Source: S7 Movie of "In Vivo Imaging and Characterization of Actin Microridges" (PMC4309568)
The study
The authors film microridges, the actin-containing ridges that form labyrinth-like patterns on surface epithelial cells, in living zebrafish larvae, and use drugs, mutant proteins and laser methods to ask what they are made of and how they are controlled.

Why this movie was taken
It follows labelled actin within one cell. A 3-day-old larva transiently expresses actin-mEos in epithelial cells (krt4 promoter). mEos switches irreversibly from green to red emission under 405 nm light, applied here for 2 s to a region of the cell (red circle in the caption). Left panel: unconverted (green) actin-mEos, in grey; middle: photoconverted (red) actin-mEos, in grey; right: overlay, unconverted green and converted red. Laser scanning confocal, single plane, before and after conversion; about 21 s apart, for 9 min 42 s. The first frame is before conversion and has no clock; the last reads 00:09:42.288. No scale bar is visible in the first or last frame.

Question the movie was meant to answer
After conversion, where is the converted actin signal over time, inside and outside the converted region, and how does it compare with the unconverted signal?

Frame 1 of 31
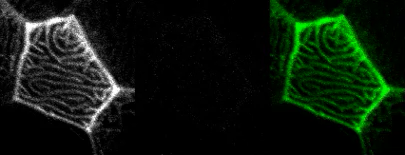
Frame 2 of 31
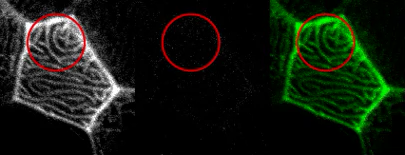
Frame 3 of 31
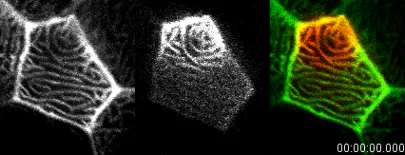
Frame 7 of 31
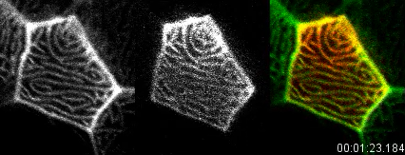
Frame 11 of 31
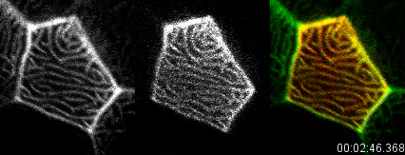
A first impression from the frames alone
Converted and unconverted actin exchange both ways within ridges that keep their layout, with no front spreading from the target. Seen: converted actin-mEos leaves the whorl and its neighbouring ridges while unconverted signal recovers there. Over the same scans distant ridges gain converted signal, near and far together, and reach a similar mixture by about 2:46. Inference: subunits pass through a shared soluble pool and are rebuilt locally, rather than filaments sliding or being transported along ridges. The ridge would then be a lasting shape made of replaceable material. This is the movie's main result, so it is important but partly expected.

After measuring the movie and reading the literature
Skin-cell ridges swap their actin within minutes
In one living fish skin cell, ridges largely kept their pattern while their labelled actin was exchanged over about a minute and a half with the rest of the cell, most likely through loose actin that reaches near and far ridges at about the same time.

Microridges are long, low actin folds. Does their actin stay, travel along them, or get replaced in place? This movie marks the actin in about a third of one cell and follows marked and unmarked actin for ten minutes. The distance claims below rest on 1 of 1 testable cell; exchange in the target is seen in 2 of 2 cells.

What could not be tested comes first. No drug was combined with photoconversion in a movie, the mEos-only control figure was unavailable, and 21 s scans would miss a freely diffusing front. In S6 the distant signal is too weak to test distance, and it shows no haze-then-pattern sequence.

Seen: converted ridge contrast in the target falls from 90 to 64 by 2:46 while unconverted contrast rises from 36 to 57, although neighbouring green is bleaching. Elsewhere the opposite happens. The converted share starts at 0.74 in the target and 0.11-0.20 far away, is 0.47 against 0.41-0.44 at 2:46, and ends at 0.42-0.46 everywhere. The layout is mostly kept: correlation 0.90, then 0.79.

No slow front is found: half-rise time does not increase with distance, while simulated slow spread would add 2 to 8.5 s per pixel in the same measurement. Ridges joined to the target start redder in the first scan but do not consistently gain faster; few pixels are involved, so a small contribution along ridges remains possible.

Inferred: the first scan shows converted signal outside the target as a nearly even haze (ridge:valley 1.31, green 2.51), from which the ridge pattern later emerges. A soluble converted pool that already fills the cell explains this best. The target-minus-far difference decays with tau 93 s, and 81-102 s across assumed display curves and clipping exclusion. Separate target and distant fits do not agree (about 107 and 76 s). A one-lifetime pool model gives a split in that direction, but a real difference is not excluded. S6 target loss has tau 78 s, bleaching included.

Treadmilling, severing and side exchange cannot be separated, and which factors drive exchange is untested.

The paper already reports that distant ridges take up converted actin within minutes and that cytosolic actin is converted too; Fig 6 shows this cell. A later paper says microridges constantly replace their actin while keeping their form. What remains new is a time constant, explicit two-way exchange and a distance test in one cell, so interest is low.

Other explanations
1. Sliding or transport along ridges as the main route (about 5%). For: at matched distance, ridges joined to the converted area are redder in frame 3 (0.34 vs about 0 at 2-6 px; 0.22 vs 0.18 at 10-16; 0.24 vs 0.13 at 16-24), and at 10-16 px they gain slightly more (0.11 vs 0.06). Against: the offset exists in the first scan; gains are lower at 2-6 px (0.07 vs 0.24), 6-10 px (0.13 vs 0.15) and 16-24 px (0.11 vs 0.17). By component, 1 of 3 touching ridges stands out (22 px, 0.31) and 2 of 3 (0.13, 0.15) match the 5 non-touching ridges (0.09-0.18). Few pixels and no significance test, so a minor contribution is not excluded.
2. Off-target 405 nm or imaging-light conversion (about 4% as main cause). Against: directly converted ridges would be patterned at once. Whole-cell red goes 83 to 96 by frame 9, then 81: the modest early rise leaves room for a small contribution. In S6, where distant red is patterned from the first scan, this or green bleed-through may account for much of the faint distant signal.
3. Bleaching, gain or display alone (about 1%). Target green rises while the neighbour falls; tau survives gamma 0.5-2 and clipping exclusion.
4. Slow diffusion through the ridge network (about 5%). Predicted +2 to +8.5 s/px lies outside the measured slope, in one cell.
5. Treadmilling, severing with oligomer exchange, or side turnover: not separable here. These are versions of the best explanation; the paper's 'treadmilling' goes beyond this movie.

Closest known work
Nearest: PMC4309568 (source, opened at matching passages and Fig 6): same cell, same main conclusion and the same cytosolic-pool argument. Left over here: explicit two-way exchange, a time constant and the distance test, from one cell.
PMC7535935 (opened at matches): microridges 'constantly replace their F-actin scaffolds' and need keratins to keep form despite turnover. Same idea of a lasting shape of replaceable material; basis is Arp2/3 inhibition.
PMC10238495 (opened at matches): cites actin treadmilling in microridges as known.
PMC6704121 (opened at matches): branched networks and Arp2/3; no turnover measurement among matches.
PMC4895443 (term search, no match).
PMC3038862 (opened at matches): photoconverted actin monomers entering existing podosomes; same assay logic, other cells.
PMC11058337 (opened at matches): zebrafish calyceal processes keep length despite rapid actin turnover; other protrusion, new-synthesis label.
The 2020 JCB microridge paper cited in PMC7535935 did not appear in my searches.

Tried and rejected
- Boundary width over time: too noisy to use as proof. My first report gave the early position as 0-3 px; it ranged from 2.9 to -4.5.
- First S6 target mask covered the whole frame; target numbers discarded, redone. The S6 green-recovery exponential did not converge.
- S6 distance test: flat normalised curves, uninformative; 'rises together' for S6 is withdrawn.
- First reaction-diffusion model had a wrong starting pool; a second run returned nothing; replaced by a check.
- Connected ridges first seemed ahead; distance matching and components show a starting offset without a consistent later lead.
- Pre-conversion comparison rejected because gain or display changed.

